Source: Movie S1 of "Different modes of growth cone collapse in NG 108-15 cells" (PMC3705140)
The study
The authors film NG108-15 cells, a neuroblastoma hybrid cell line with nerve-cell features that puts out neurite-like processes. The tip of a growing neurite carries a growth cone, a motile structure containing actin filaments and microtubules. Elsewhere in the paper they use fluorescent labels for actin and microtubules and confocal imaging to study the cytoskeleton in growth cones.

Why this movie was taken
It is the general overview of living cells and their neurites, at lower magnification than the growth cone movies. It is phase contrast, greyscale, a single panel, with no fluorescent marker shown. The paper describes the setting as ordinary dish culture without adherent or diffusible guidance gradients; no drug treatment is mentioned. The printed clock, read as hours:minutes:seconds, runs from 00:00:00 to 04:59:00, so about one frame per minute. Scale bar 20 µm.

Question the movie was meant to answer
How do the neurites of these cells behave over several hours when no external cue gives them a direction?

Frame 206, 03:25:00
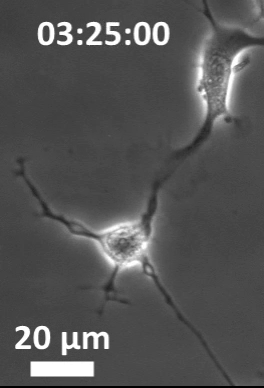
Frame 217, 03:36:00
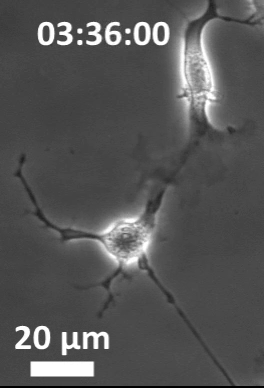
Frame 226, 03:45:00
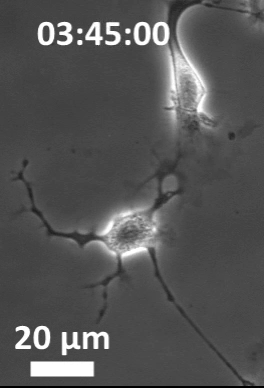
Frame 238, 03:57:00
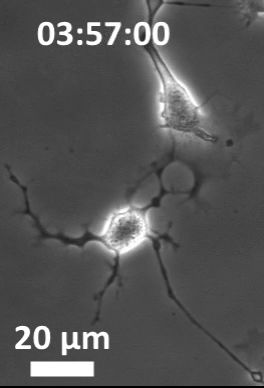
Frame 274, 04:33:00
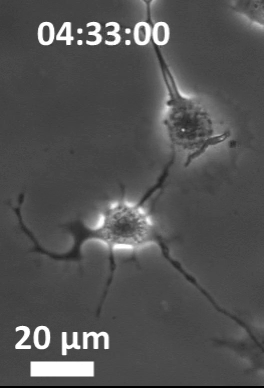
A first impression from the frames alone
A round hole opens in a thin cell sheet, doubles in width, gathers a dark rim, then breaks into a strand, resembling cellular dewetting. Seen: a hole about 5 µm wide at 03:45 grows to about 10 µm by 03:57 and stays nearly circular. Its far rim darkens and moves outward. The outline is lost by about 04:03 and a zigzag strand remains. Known: tunnels through toxin-treated endothelial cells open as round holes, where membrane tension works against a line tension at a thickened rim. Inference: a thin neurite web may perforate in a similar way, so hole opening could be one route from veil to bundled strand. Veil condensation would then not need only edge retraction or microtubule bundling. Contraction between separate adhered strands is the main alternative. A round window between the two cells at 01:08-01:25 may be a second, looser example.

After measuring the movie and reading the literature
A round gap widens inside a thin veil
In one event, a nearly round gap opened where two nerve-like cells touch and widened over about 20 minutes into a very thin sheet of cell while its rim darkened, but whether it began as a tear in that sheet and what force opened it remain unknown.

The tests this claim most needs cannot be run on this movie: whether the sheet was continuous just before the gap opened, whether actin fills the rim, and whether changing tension changes the gap. The count is one event in one movie, and none of five other movies opened repeats it.

Two NG108-15 cells are joined by a stalk made of a dark neurite from the lower cell and a thin process from the upper one. The first reader saw a round hole open there and likened it to cellular dewetting. The gap is real. Its equivalent diameter grows from 2.5 µm at frame 221 to 10.9 at 04:00, mostly with circularity 0.82-0.94. A static speck moved within about 3 pixels while the right edge moved 25.

Is there a sheet for a hole to open in? My first pixel tests found background values ahead of the right rim, but the same test also mostly missed a faint veil that can be seen by eye. Averaging three frames and stretching contrast shows a thin veil with a dark margin spreading over this ground from about frame 202. Remnants remain beyond the rim as the gap grows, and the rim's integrated darkness rises from 65 to 176 between frames 226 and 238. Upper ground also held dim material. So the first reader was right that a thin web is involved and that a dark rim gathers, although phase halo makes the darkness only a rough guide to material.

Other parts do not hold. The gap starts at frames 218-221 beside a notch whose right side has no detectable wall at 216-217, with left filament, neurite and node already in place. The left and bottom sides never move and the floor is a strand, so growth is one-sided. The node was drifting right beforehand, so outside pulling may contribute. The ring does not turn into a strand; its right side retracts and the old floor and arm remain.

The best reading is a gap at a seam whose free veil edges withdraw and gather. True perforation is possible, about one in four. The known toxin-induced tunnels share the round shape, rim and size (PMC5490010) but open about fifteen times faster in area. Concave contractile edges also become near-circular without any hole (PMC8391736).

The source paper cites this movie only for elongation and retraction, and the seven figures I viewed do not show the event. A membrane label and LifeAct at seconds resolution would decide.

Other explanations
1. Dewetting-like perforation of a continuous veil (about 27%). For: round shape, surrounding veil, rim darkening with growth, about 11 µm maximum, slight slowing (saturating fit R2 0.995 versus linear 0.989; extra parameter, not decisive). A bright chink appears inside the neurite-node contact at frame 218. Against: at 216-217 the notch has no detectable wall at 0-40 degrees (depth 0-1) and at 0 degrees stays faint to 224, which fits an opening at the seam, though a thin veil may lie unseen there; left filament, neurite and node already framed the site; two sides fixed. Area gain about 4.4 µm²/min versus 1.1 µm²/s initial opening in toxin-treated control endothelium (PMC10959525), about 15 times slower, different cells and averaging.
2. Processes moving apart with no role for the veil (about 14%). For: node drift before opening. Against: veil seen, rim darkens.
3. Optical artefact (about 1%): coherent edges for about 25 frames argue against.

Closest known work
Nearest: PMC5490010 (opened by passages), cellular dewetting: tunnels up to about 10 µm with an actomyosin cable at the rim. Same: round gap in a thin cell sheet, rim, size. Differs: toxin-treated endothelium, transcellular, no strands framing two sides.
PMC10959525 (opened by passages): same tunnels, far faster opening.
PMC8391736 (opened by passages): concave edges between adhesions near-circular through line and surface tension; explains roundness without perforation.
PMC5478281 (opened by passages): axon shafts zipper at about 1 µm/min and loops open on pulling; no veil or rim.
Left as new: one untreated case of a gap widening within a neurite veil between two cells. Searches found no neurite veil report, but these match titles and abstracts only.

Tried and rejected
My first submission said the rim crossed apparently bare dish and rejected the interpretation. Time-averaging with stretched contrast shows a veil there, so that claim is withdrawn; the pixel tests behind it lacked sensitivity. The maximin-path test was limited by background and cannot discriminate. Contours in a check were flipped and ignored. Segmentation leaked at frame 220. Automatic rim tracking in a check jumped to the veil margin at some frames (220; 222-224 at 35 degrees), so only frames 226 onward are quoted for rim darkness. Growth fits do not discriminate. First drift check missed the dot; repeated. MOESM7 gap area depends on a threshold; only direction used.

